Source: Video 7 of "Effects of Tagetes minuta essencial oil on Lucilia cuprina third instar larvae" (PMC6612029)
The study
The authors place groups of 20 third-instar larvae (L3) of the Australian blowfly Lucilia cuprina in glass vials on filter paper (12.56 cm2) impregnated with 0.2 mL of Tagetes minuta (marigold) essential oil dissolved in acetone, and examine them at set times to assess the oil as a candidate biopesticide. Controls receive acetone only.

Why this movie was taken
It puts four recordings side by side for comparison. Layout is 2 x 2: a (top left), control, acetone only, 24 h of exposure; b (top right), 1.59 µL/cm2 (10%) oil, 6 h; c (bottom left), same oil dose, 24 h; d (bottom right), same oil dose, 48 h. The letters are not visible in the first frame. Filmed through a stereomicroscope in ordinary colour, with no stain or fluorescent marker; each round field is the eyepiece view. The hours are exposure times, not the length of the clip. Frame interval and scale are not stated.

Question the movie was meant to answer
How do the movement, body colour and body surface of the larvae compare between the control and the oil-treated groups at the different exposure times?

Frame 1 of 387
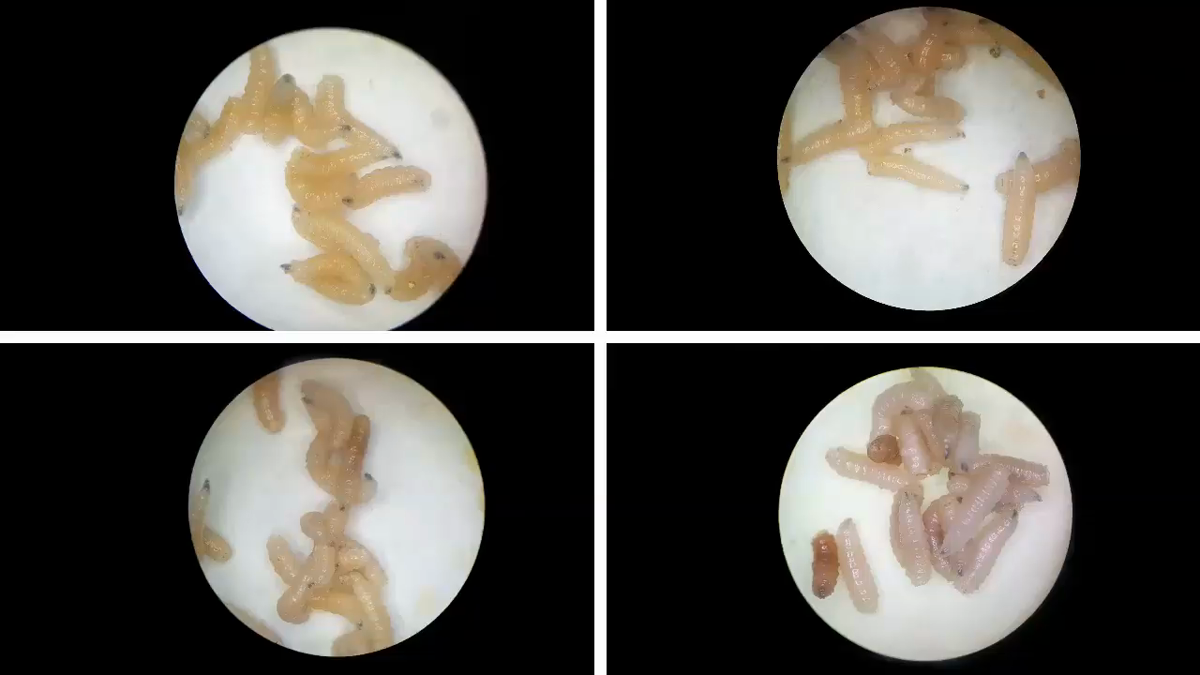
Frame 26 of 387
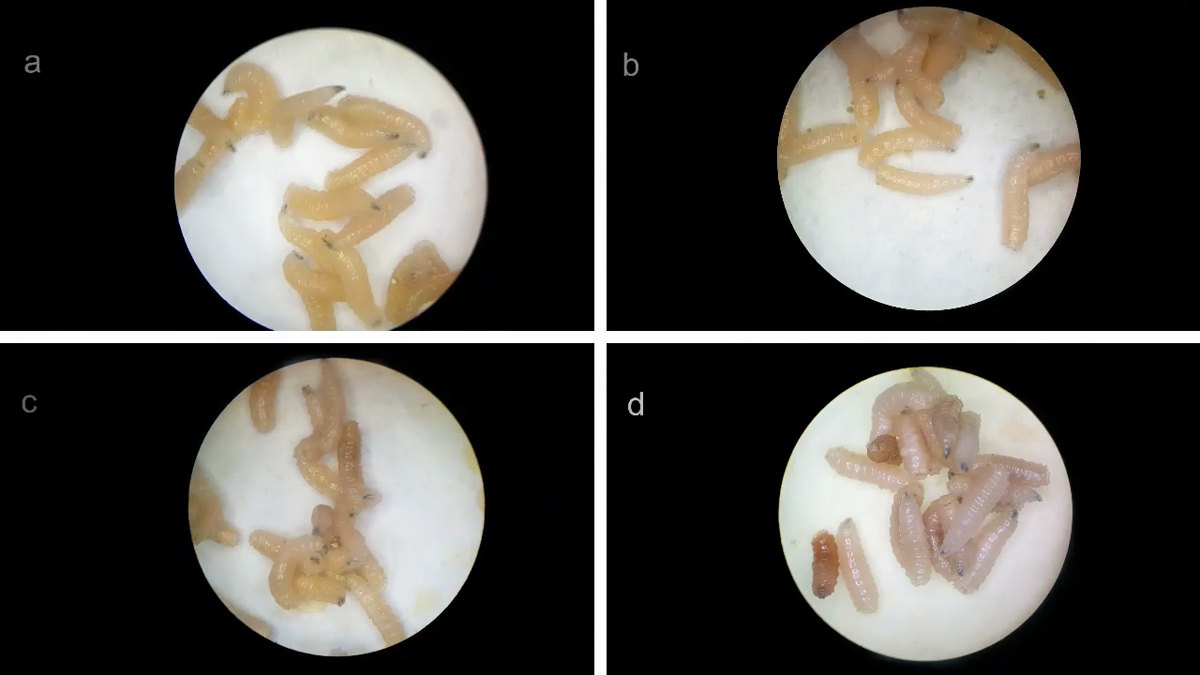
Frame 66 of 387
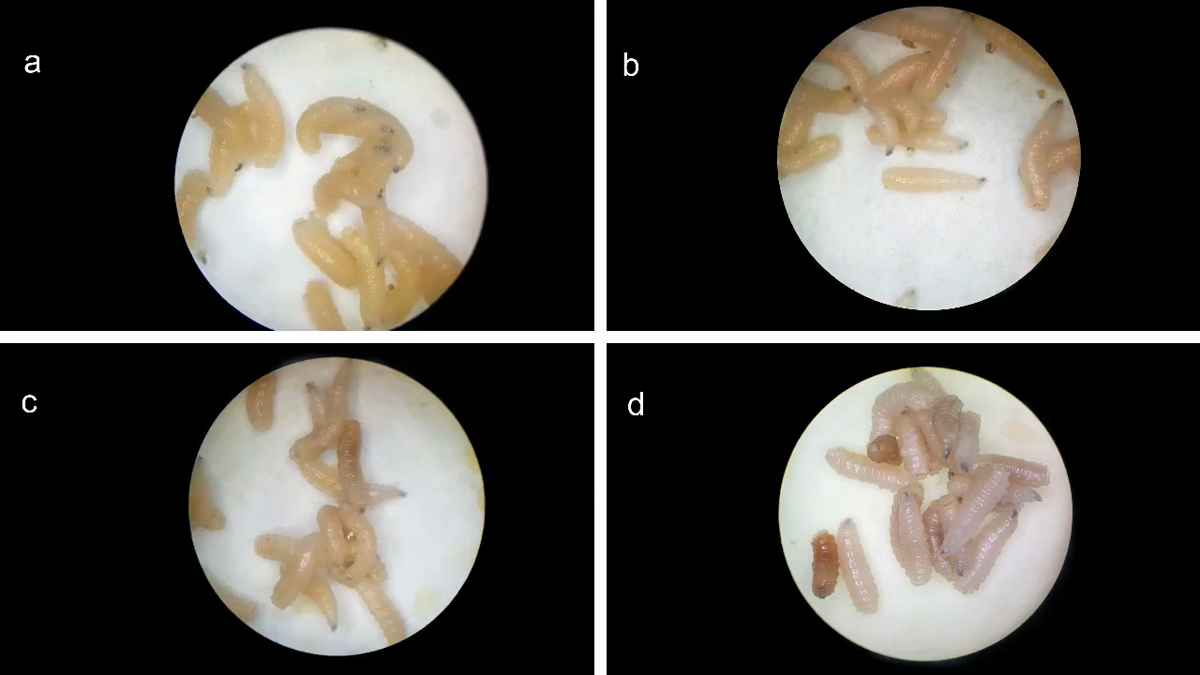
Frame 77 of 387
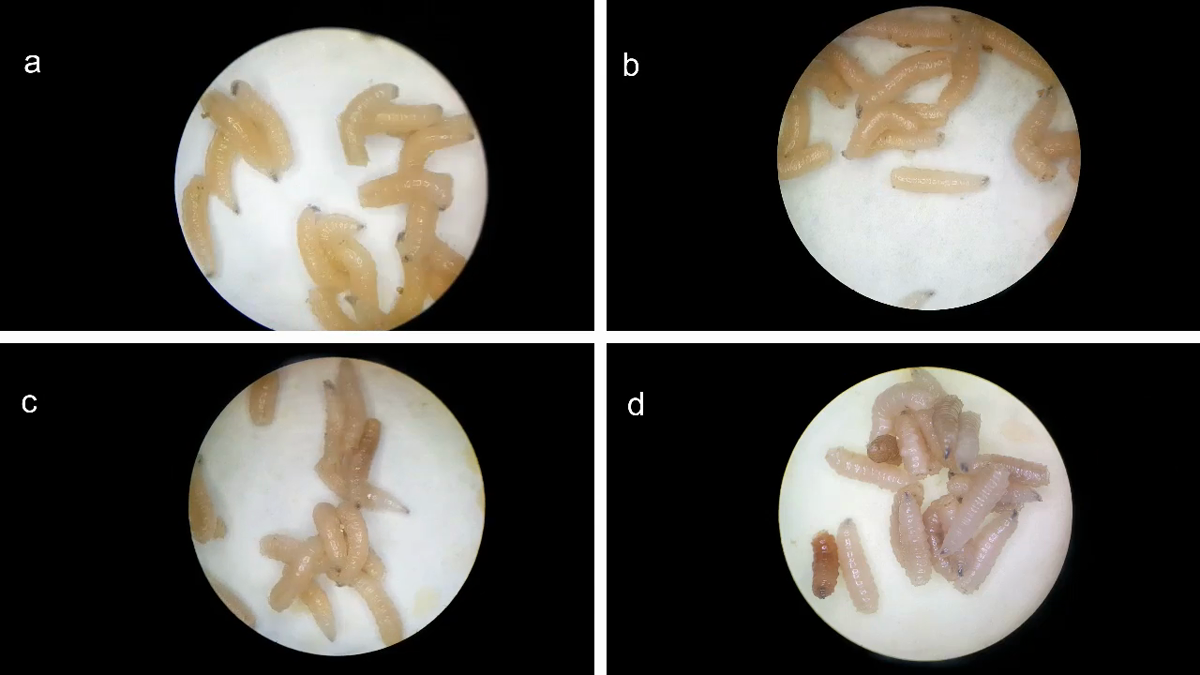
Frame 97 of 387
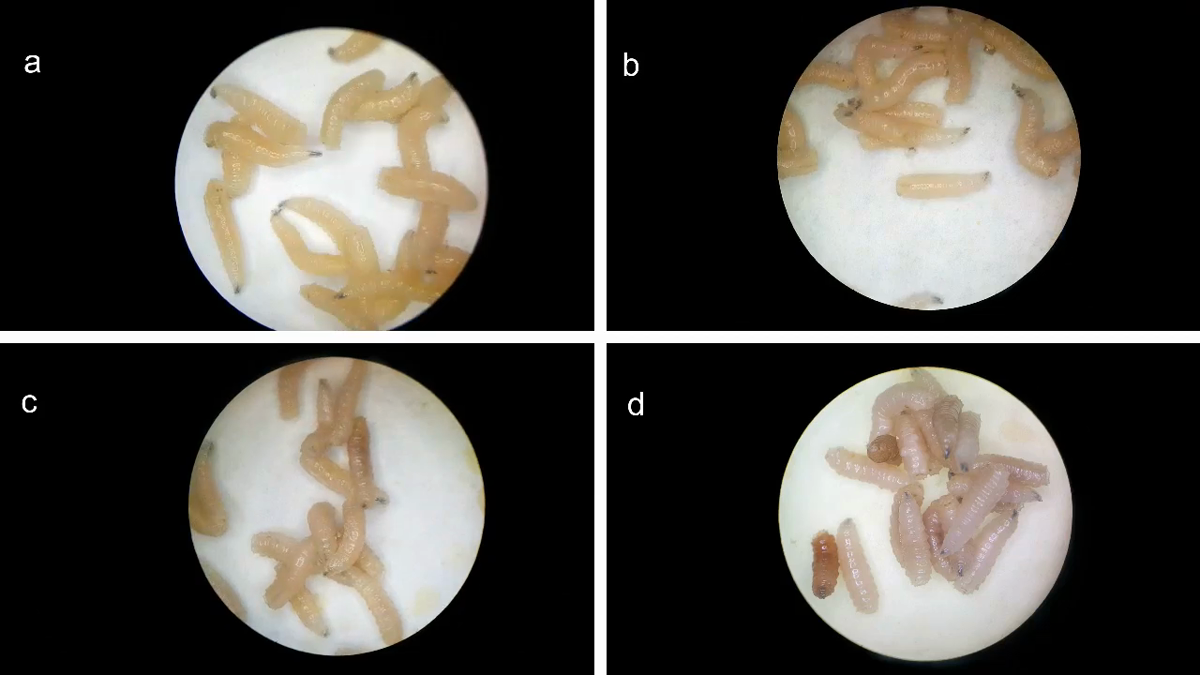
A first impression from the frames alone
Larvae still move in the 24 h group, but none moves at 48 h: a late collapse, not a fast knockdown. Seen: larvae in the 24 h group coil, reach and regroup through the clip, while no body at 48 h changes pose from first to last frame. Established: many essential-oil terpenes act on insect nerve targets, and such effects often appear within minutes to hours. Inference: if the same dose leaves bending and extension working at 24 h, death at 48 h may come mainly from something slower, such as water loss through a damaged cuticle, tracheal or gut damage, failed metabolism or infection, rather than acute nerve block. Cumulative uptake by a nerve toxin remains possible. The groups may be different animals, and this comparison has no 48 h control.

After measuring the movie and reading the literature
Oil-treated maggots move at 24 h, none at 48 h
In one filmed group each, most blowfly maggots kept on marigold oil for a day still bend and reach, none of about 17 kept on it for two days moves, and solvent-only maggots still crawl at two days; the authors already report this, and the movie cannot tell how the oil kills.

What cannot be tested comes first. The movie contains no touch or recovery test, no second 48 h oil vial, no animals followed from 24 to 48 h and no nerve, water-loss or tissue measurement, so it cannot say how the oil kills.

What is seen is simple. After 48 h on Tagetes oil, 0 of about 17 maggots in view changes pose. Ten measured places on the pile shifted by no more than 0.16 px, although an imposed half-pixel shift was recovered. A whole-field flow map did show shifts up to about 2 px, but the maximum lies on blank paper and the field edge. The last 58 or so frames of that panel are probably a held frame, so the evidence covers about 329 frames.

After 24 h on the same dose, at least 6 of about 10 maggots in view bend or extend by themselves; at least two, a stiff brown one and a pale one, are not clearly self-moving. Mean flow was 2.47 px per six frames against 5.66 in the 24 h acetone panel and 0.05 at 48 h. The first reader's wording, that larvae still move at 24 h, therefore holds, but the group is mixed and slower than its control. 'Late collapse' is too strong.

The control thought missing exists. In the 48 h acetone movie at least 7 of about 8 maggots move around one normal puparium, so age, starvation or pupariation alone does not explain the stillness. The other oil files show the same scenes as the panels, so there is no independent repeat.

The source paper, which has no figures, states all of this in its text and video legends: normal motility at 6 h, accentuated decrease at 24 h, complete loss of motility and death at 48 h. Nothing is left as new in the observation. The nearest other paper opened, from the same laboratory, shows slowing and deaths within hours with turmeric-leaf oil in the same species and assay, so onset differs between oils.

The mechanistic inference is untested. Complete fast knockdown of the group by 24 h is excluded for the larvae in view; partial, cumulative or delayed nerve poisoning and slow tissue damage all remain.

One lead remains: the 6 h oil clip has flow (2.36) as low as the 24 h clip although the paper calls it normal. It is one clip, with different crowding and no opened 6 h control. Interest is low.

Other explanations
1. Ordinary prepupal quiescence, pupariation, starvation or age: about 3%. For: two brown bodies in d. Against: 48 h acetone larvae crawl (at least 7 of about 8) beside a smooth puparium. Age-matched control test: run, came out against this rival.
2. Still image or encoding artefact over the whole of d: about 2%; likely only after frame 329. Against: changing noise before that, the same scene in a separate file, legend states complete loss of motility.
3. Reversible narcosis rather than death: about 7%. For: no touch or recovery test; the same group reports recovery of motion in some L. cuprina larvae 24 h after alpha-phellandrene. Against: changed body colour and the authors' death score.
4. Mechanism only: slow non-neural damage versus cumulative or partial neurotoxicity. Not separable here; no test available.

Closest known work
PMC6612029 (opened): the source; the same larvae and the same finding in its legends. Nothing new is left in the observation.
Nearest other paper opened: PMC6251368: same group, species and assay with turmeric-leaf oil and alpha-phellandrene; reduced motion (and, for the oil, some deaths) already at 6 h, stronger at 24 h, some recovery. Differs: other oil, faster onset.
PMC6657013 (opened): same design in Cochliomyia macellaria; effects within hours.
PMC6382167 (passages opened): Lucilia sericata adults and eggs, other oils, acetylcholinesterase assay; not larvae, not Tagetes.
PMC6278309 (passages opened): Tagetes review; no blowfly-larva passage returned.
PMC10403520 (passages opened): thyme-oil cuticle penetration in housefly; background only.
PMC10146918 and PMC9977545 (abstracts only): delayed or time-dependent mosquito-larva mortality from essential oils.

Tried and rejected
Frozen-panel artefact: rejected for frames 1-329 of d, probable afterwards. Residual twitch in d: the flow hotspot is on blank paper; body patches moved 0.16 px or less. Age or pupariation: rejected by mmc3. mmc5 as replicate: rejected, same footage as panel c. Matching mmc4 to panel b failed numerically (r about 0.72, probably because panel b is cropped); same footage by eye. 'All larvae move at 24 h' was not supported and was narrowed to at least 6 of about 10. Flow in separate files is in a larger pixel scale and is not compared directly with the panels. Eight literature searches found no study separating nerve block from slow damage for this oil in blowfly larvae.

